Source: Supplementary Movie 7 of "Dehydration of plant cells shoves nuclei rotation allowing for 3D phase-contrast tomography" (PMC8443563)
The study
The authors film living, unlabelled onion epidermal cells with a digital holographic microscope while a single cell layer between two glass slides slowly loses water (lab at 20 °C, 35% humidity). Several phase views of the same nucleus are combined by computer into a 3D map of refractive index.

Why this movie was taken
It repeats the method on a second optical setup (20× objective, red laser, 632.8 nm). First part: time lapse of quantitative phase maps, where grey level reports optical thickness contrast (refractive index contrast times thickness), with coloured boxes marking four nuclei, followed by slice-by-slice views of each refractive index tomogram. Second part: four panels of iso-level 3D surfaces, labelled nucleus + nucleolus 3, 4 (top), 5, 6 (bottom), with the nucleus pale yellow and the nucleolus red, along with refractive index histograms (nucleus yellow, nucleolus red). In this part time is not biological time. Frame interval and scale are not stated for this movie.

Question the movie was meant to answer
What do the nuclei do during the time lapse, and what internal structure and refractive index distribution do the reconstructed nuclei have?

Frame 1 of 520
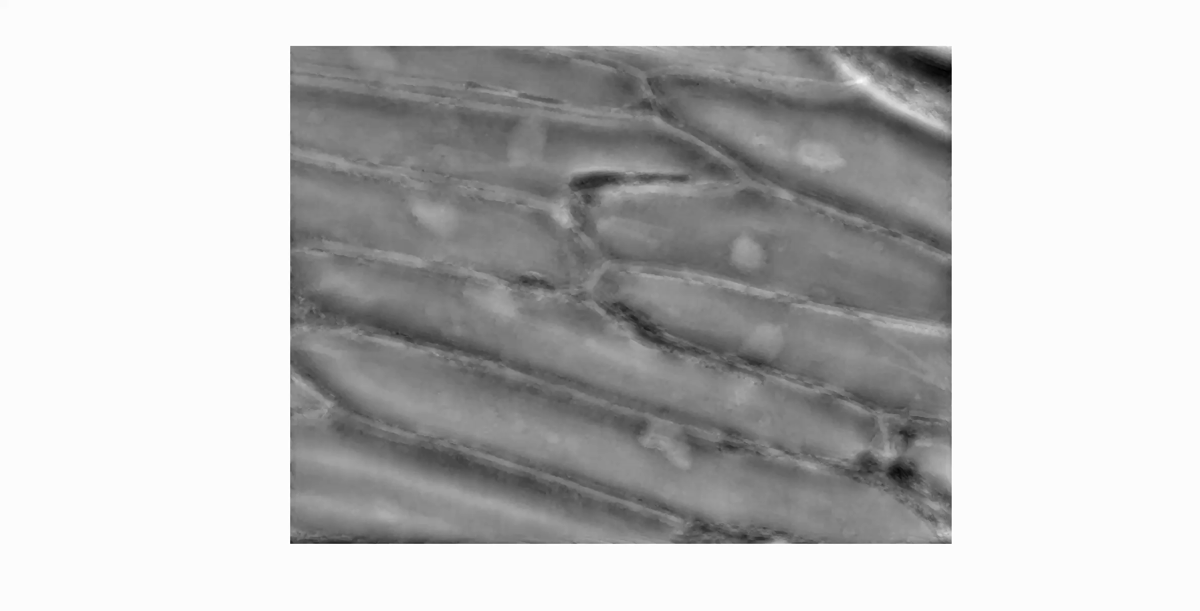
The onion epidermis is a single sheet of long, living cells joined along shared walls. In such cells a large, watery vacuole normally fills most of the volume and presses the thin cytoplasm against the wall, keeping the cell turgid. The nucleus sits in that cytoplasmic layer or hangs in strands across the vacuole, positioned by actin and myosin. It is packed with chromatin, RNA and protein, and its nucleolus, where ribosomes are assembled, is usually denser still.

No dye is needed because this material delays light more than vacuolar sap does, so each nucleus stands out as a brighter body in the phase map. Its outline depends on orientation: one nucleus is nearly round, one in the neighbouring cell above is a flatter oval, and another, lying near a side wall, looks irregular, perhaps with cytoplasm gathered around it. Nucleoli cannot be told apart with confidence here.

The cells still span their walls, with no clear sign of protoplasts pulling away, so severe plasmolysis is not evident. The experiment now lets water leave slowly. Falling turgor and a shrinking vacuole could loosen or shift the nuclei; if they turn, they would present the different views a tomogram needs. One frame cannot show whether they do.

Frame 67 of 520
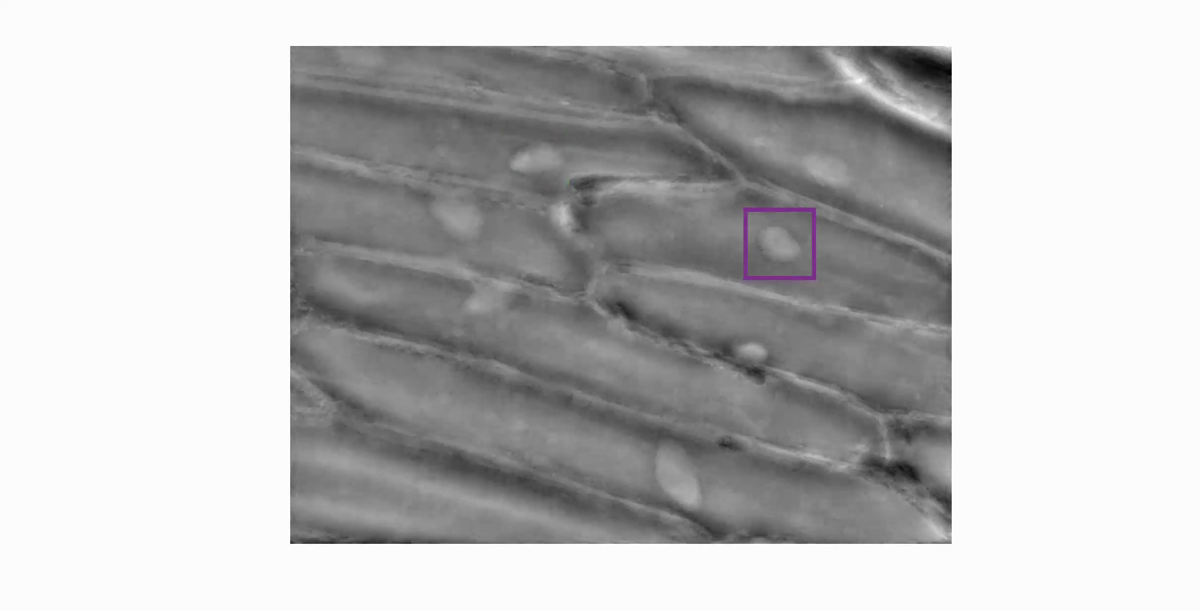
The nuclei are moving and apparently turning inside cells whose walls stay in place, each on its own course, so this is not tissue drift. In the upper-left cell, the nucleus goes from a faint upright oval to a narrow, brighter diagonal rod, then to an oval lying along the cell. From about frame 41 to 62 a compact bright spot stays at one end of it while its width grows, a possible nucleolus carried round with the nucleus, although optical thickness alone cannot separate dense from thick. The first round nucleus shifts along its cell and becomes a tilted oval. Its neighbour below goes from a pale disc to a small, bright body against the side wall.

Narrowing together with brightening fits a flattened nucleus turning edge-on, since light then crosses more nuclear material. Compression or water loss from the nucleus could contribute, but the rod's later broadening argues against simple shrinkage. Falling turgor may be loosening the nuclei while actomyosin or cytoplasmic flow pulls them; this movie cannot separate these.

The irregular nucleus near a side wall has become a smooth, long oval, so its earlier outline may have reflected orientation or temporary deformation rather than gathered cytoplasm.

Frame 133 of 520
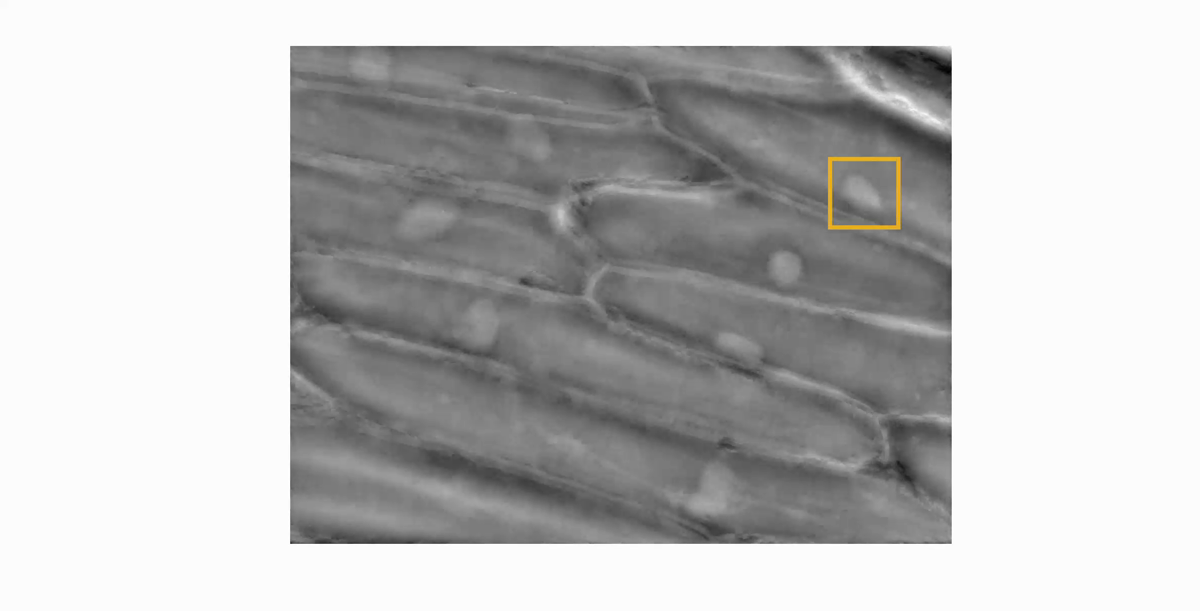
The nuclei keep turning and travelling independently, and some of the earlier shape changes now reverse. The small, bright nucleus against the side wall lengthens along that wall, to roughly one and a half times its earlier length, and dims, which is what a body turning its broader face to the light would do; lasting compaction or steady water loss is harder to reconcile with this. The nucleus first followed in the neighbouring cell rounds from a tilted oval into a disc, while the one beyond it slides farther along its own cell. In the upper-left cell, the nucleus becomes broad and faint.

Part of this happens in a single step between frames 101 and 102, when nuclei in several cells take new outlines together, including the one at the side wall. A gap in the recording is the simplest explanation; a shared mechanical shift is possible. The long oval nucleus becomes lopsided again, with faint material briefly beside it, so gathered cytoplasm remains possible, as does deformation.

The cell outlines hold, with no clear protoplast retraction. Cytoplasmic flow and actomyosin pulling probably drive these separate paths, but neither is directly visible.

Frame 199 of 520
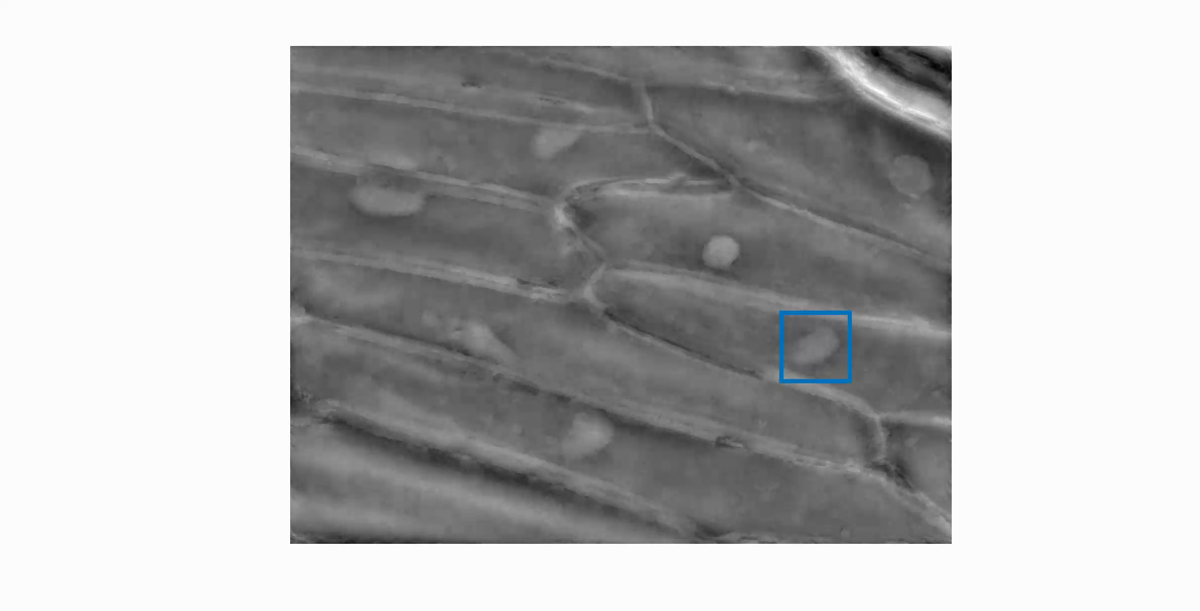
The nuclei keep changing orientation and place, and two now probably lie nearly face-on. The nucleus that hugged the side wall comes away from it as a pale, small body, then slowly broadens into a disc and a slanted oval. The bright oval in the cell beyond slides farther along and becomes a wide, faint disc. Broadening with dimming again suits a flattened body turning; swelling or dilution cannot be excluded, but general water loss alone would not produce it. Between them, the round nucleus reverses course along its cell but stays compact and bright, so one tissue-wide loss of nuclear material is unlikely.

In the left cells, one nucleus stretches out along a wall, while the lopsided one relocates as a simpler oval, favouring changing orientation or temporary deformation over fixed shape.

Nearly all the displacement falls in one step, between frames 152 and 153, when the round nucleus and the one at the side wall each appear two to three of their own lengths away. The whole tissue also shifts slightly and the shading along its walls changes in the same step, which points to unrecorded time rather than to nuclei leaping together. Afterwards change from frame to frame is less than half what it was. The walls largely hold, with no clear protoplast retraction.

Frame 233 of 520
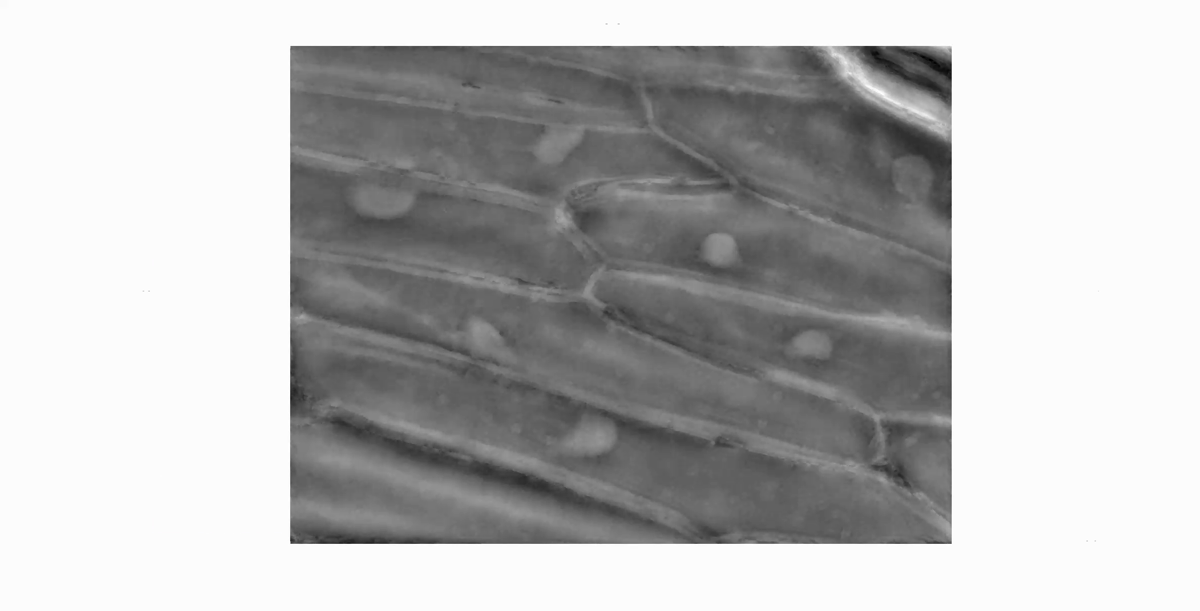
The nuclei have almost stopped travelling and now mainly change orientation or shape in place. The one that left the side wall turns from a faint, slanted oval into a shorter, brighter, rounder body by about frame 216, then becomes slightly flattened along the cell. Shortening with brightening again fits a flattened nucleus tilting so that light crosses more of it. Local compaction could look similar, but the round nucleus next door barely changes and the broad one beyond stays wide and faint, so the tissue shows no uniform nuclear shrinkage.

The lopsided nucleus in the lower cell keeps a rounded main body with a fainter extension on one side. Its persistence strengthens the case for attached cytoplasm, though a thinner part of the nucleus remains possible.

With walls steady and no clear protoplast retraction, weaker streaming or firmer anchoring could explain the reduced travel; so could shorter real time between frames.

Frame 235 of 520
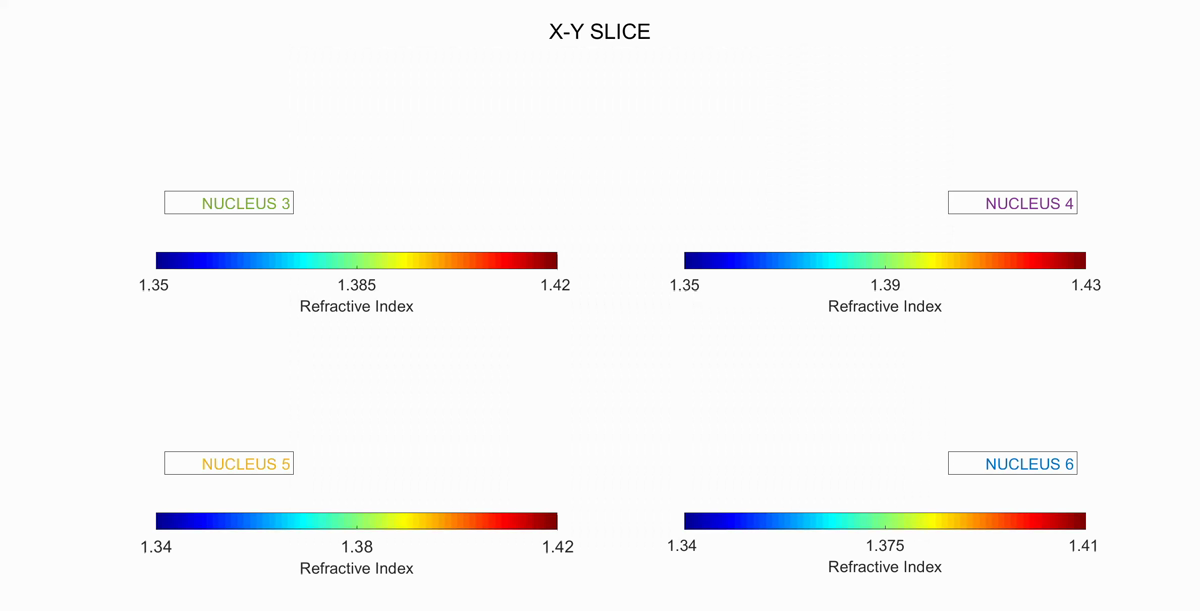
The living record ends here, with no further nuclear event: from frame 234 the movie turns to the reconstructed nuclei 3 to 6, and no section is drawn yet. From now on, change means moving through a nucleus in depth, so nothing should be read as growth, shrinkage or movement.

The phase maps mixed nuclear thickness with density; refractive index separates them. It rises roughly with dry mass per volume, so chromatin, protein and RNA raise it and water lowers it. The scales start at 1.34–1.35, a little above pure water (about 1.33), and end at 1.41–1.43. These are display limits rather than measured averages, and they differ between nuclei, so the same shade need not mean the same density. A compact nucleolus should appear as a local high.

Each map merges views from different moments, so it assumes the nucleus turned without changing inside. It cannot by itself exclude gradual water loss.

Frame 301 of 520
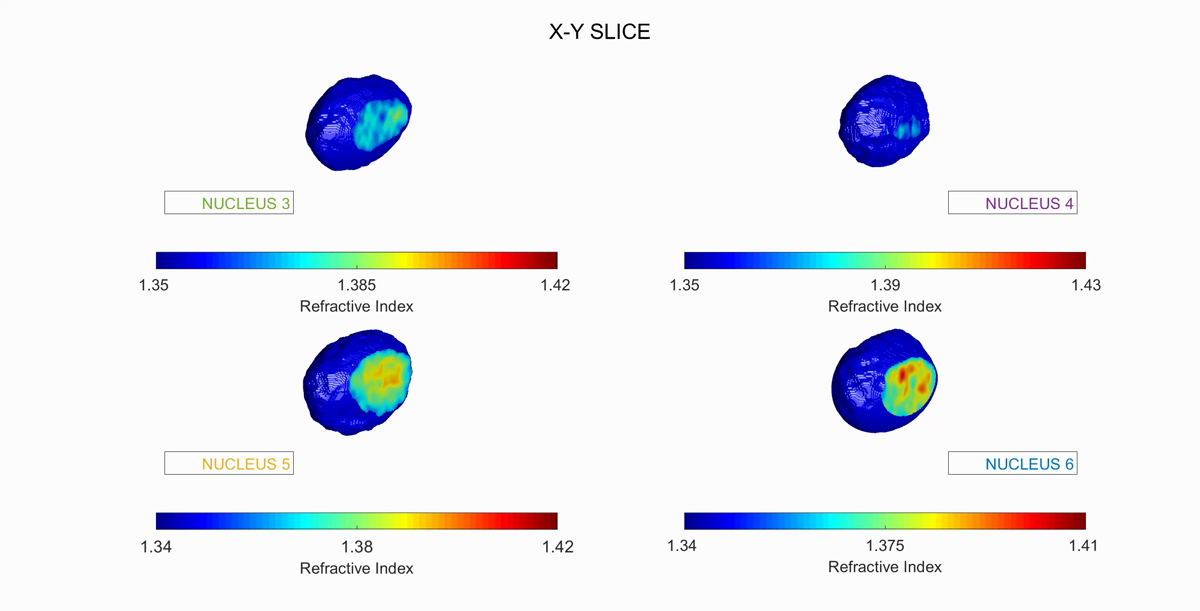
The four nuclei contain unevenly packed material, and the sections now pass from one side of each body almost to the other. In nucleus 3, most of the interior sits around 1.37–1.39, but one off-centre region near the edge climbs close to 1.42 in the middle sections and fades beyond them. That compact high is a good candidate for a nucleolus, where RNA and protein are concentrated. Nucleus 5 has a broader dense region that shifts position with depth, perhaps an irregular or oblique nucleolus.

Nucleus 4 has several weaker highs, but one small spot at its edge, opposite in position to nucleus 3's, also reaches about 1.42 around frames 274–276; it is a tentative nucleolus candidate. Nucleus 6 shows several scattered highs, with no obvious single nucleolus in these sections. Condensed chromatin or more than one nucleolus could produce these, but so could reconstruction noise. The low outer rim probably reflects the boundary with watery surroundings, blurred by limited resolution, rather than a distinct nuclear layer.

The reconstructed nuclei are plump ovoids, so my earlier "flattened" should be read as mild flattening, unless they deformed while moving.

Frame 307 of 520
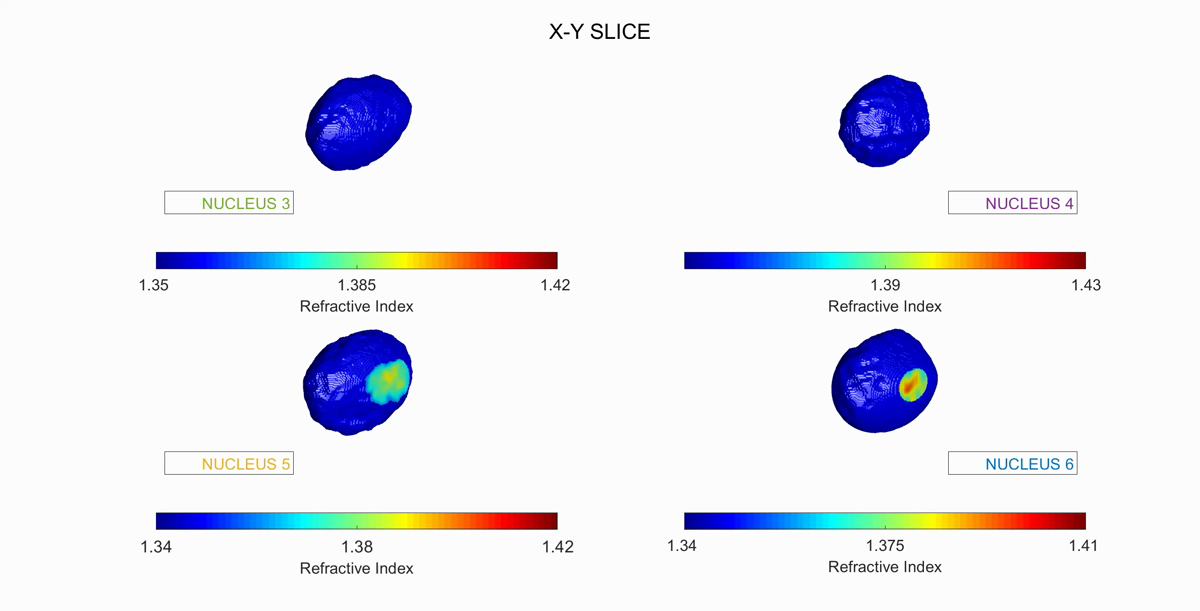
The four nuclei differ in how densely their material is packed near this side, where the sections are now cutting the last of each body; the shrinking cut faces are geometry, not nuclear shrinkage. In nuclei 3 and 4 the final sections are dilute, roughly 1.37, and break into small patches before vanishing, so neither nucleus has a strong high here. This leaves their nucleolus candidates deeper inside.

Nucleus 6 stays at about 1.38, with highs near 1.39, even as its section becomes small, and its separate highs give way to one central high. Dense material therefore comes close to the surface here, perhaps condensed chromatin near the envelope or the edge of a nucleolus, though reconstruction error is greatest near boundaries. Nucleus 5 is intermediate, with its high weakening towards this side.

Since nucleus 6 keeps only a thin low rim, boundary blur alone may not explain the broader fading in nuclei 3 and 4.

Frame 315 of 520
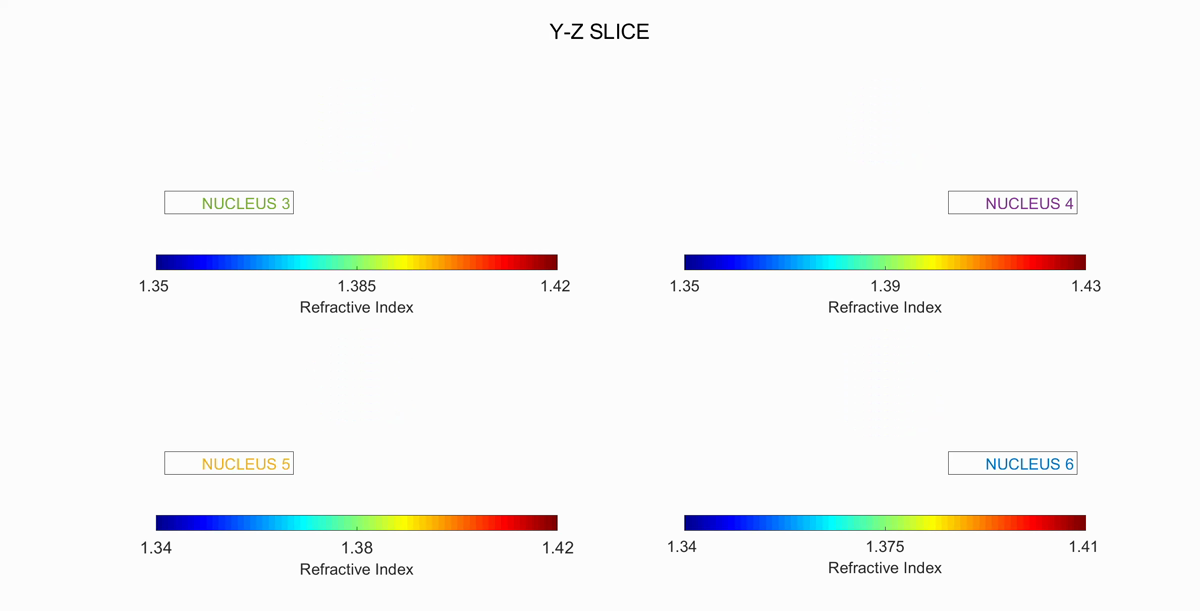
Nucleus 5 also thins out towards this side: by frame 310 its remaining section has fallen from a high near 1.39 to a fairly even 1.37 or so, and its dense region no longer shows. This puts it with nuclei 3 and 4, whose outer material on this side is dilute, and suggests that its nucleolus candidate, like theirs, lies deeper. Nucleus 6 has already closed over by then. Its last visible section was still dense, but thinner sections may have passed unseen, so my contrast between it and the others should be held loosely.

No nucleus is drawn at frame 315, where the view switches to Y-Z sections; nothing biological has disappeared. The new cutting direction is a useful test. A real nucleolus should remain a compact high from this side too, whereas a high smeared along one axis would point to reconstruction error.

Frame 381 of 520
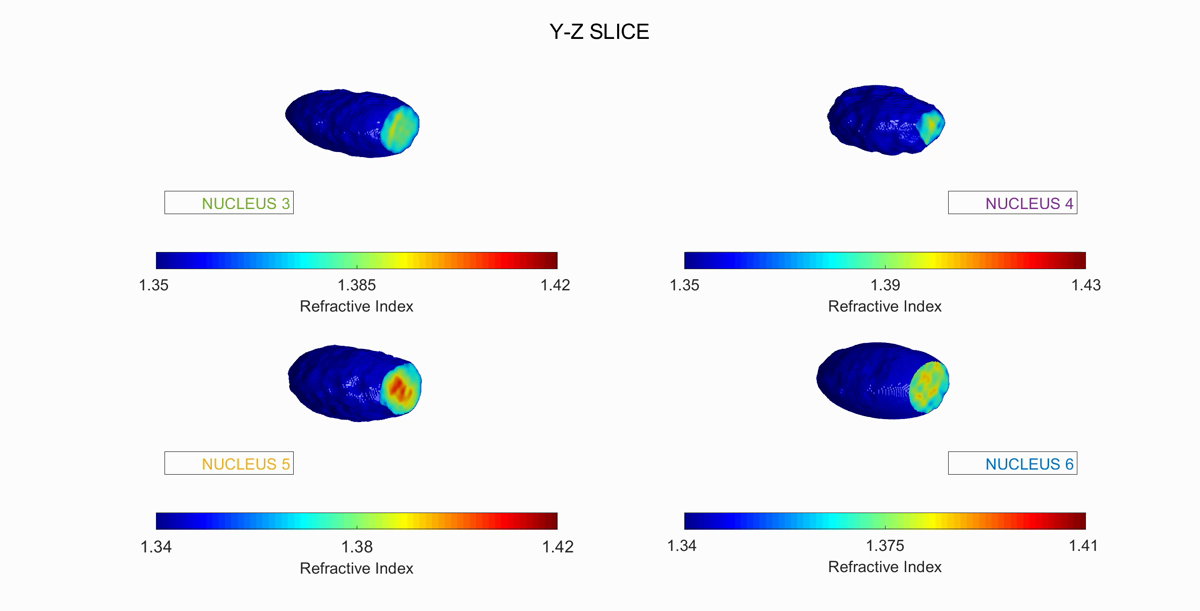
Nuclei 3 and 5 each pass the cross-cut test: their dense region remains a local high from this direction, as expected if RNA and protein are concentrated in a nucleolus. In nucleus 3 it appears in the first sections, around 1.40–1.41, and gives way to a fairly even 1.37–1.39 through the rest of the body. In nucleus 5 it builds up towards the opposite end of the sweep and is still near 1.41 inside a lower rim. Both candidates are therefore displaced towards one end of an elongated nucleus, so my "deeper inside" holds only for the earlier cutting direction. Nucleus 5's spans many sections and looks lobed, perhaps an elongated nucleolus or adjoining dense chromatin.

Nucleus 4's small candidate also reappears, as a compact spot near 1.41 around frames 375–378, close to the same end as nucleus 5's, and is gone by frame 381. Nucleus 6 opens with a central, elongated high near 1.40 in its first sections (about frames 324–330), at the same end as nucleus 3's, which could be its nucleolus. It then breaks into streaks that change between sections; condensed chromatin could produce these, but such streaking makes reconstruction error a serious alternative.

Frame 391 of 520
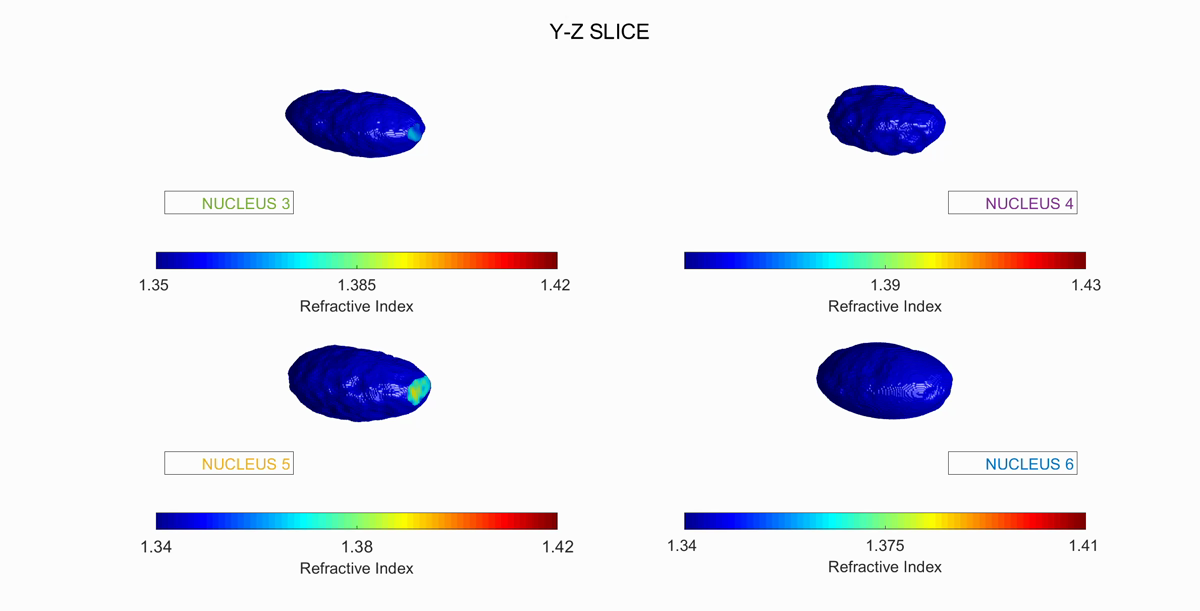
Nucleus 5 carries its dense material almost to the tip of this end, whereas nuclei 3 and 6 end in dilute material. In nucleus 5 the high stays near 1.41 until about frame 386, then weakens to about 1.39 inside a rim near 1.37 as the body tapers. That fits a nucleolus lying close to the envelope at one end, with only a thin cap of chromatin and nucleoplasm beyond it. Nucleus 3 falls from about 1.39 to 1.37 at the end opposite its own nucleolus candidate, so its dry mass is lopsided too.

Just before fading, nucleus 5's high splits into parallel bars. Real lobes are possible, but straight bars look more like reconstruction error, so I now trust the dense region more than the "lobed" shape I gave it.

Nucleus 4 closes first, with only a dilute tip beyond its compact spot. Nucleus 6 keeps a central streak for a while, but it weakens from about 1.39 to below 1.38 by frame 388 and the last sections are near 1.36–1.37. Its densest region therefore lies at the opposite end too, on the same side as nucleus 3's.

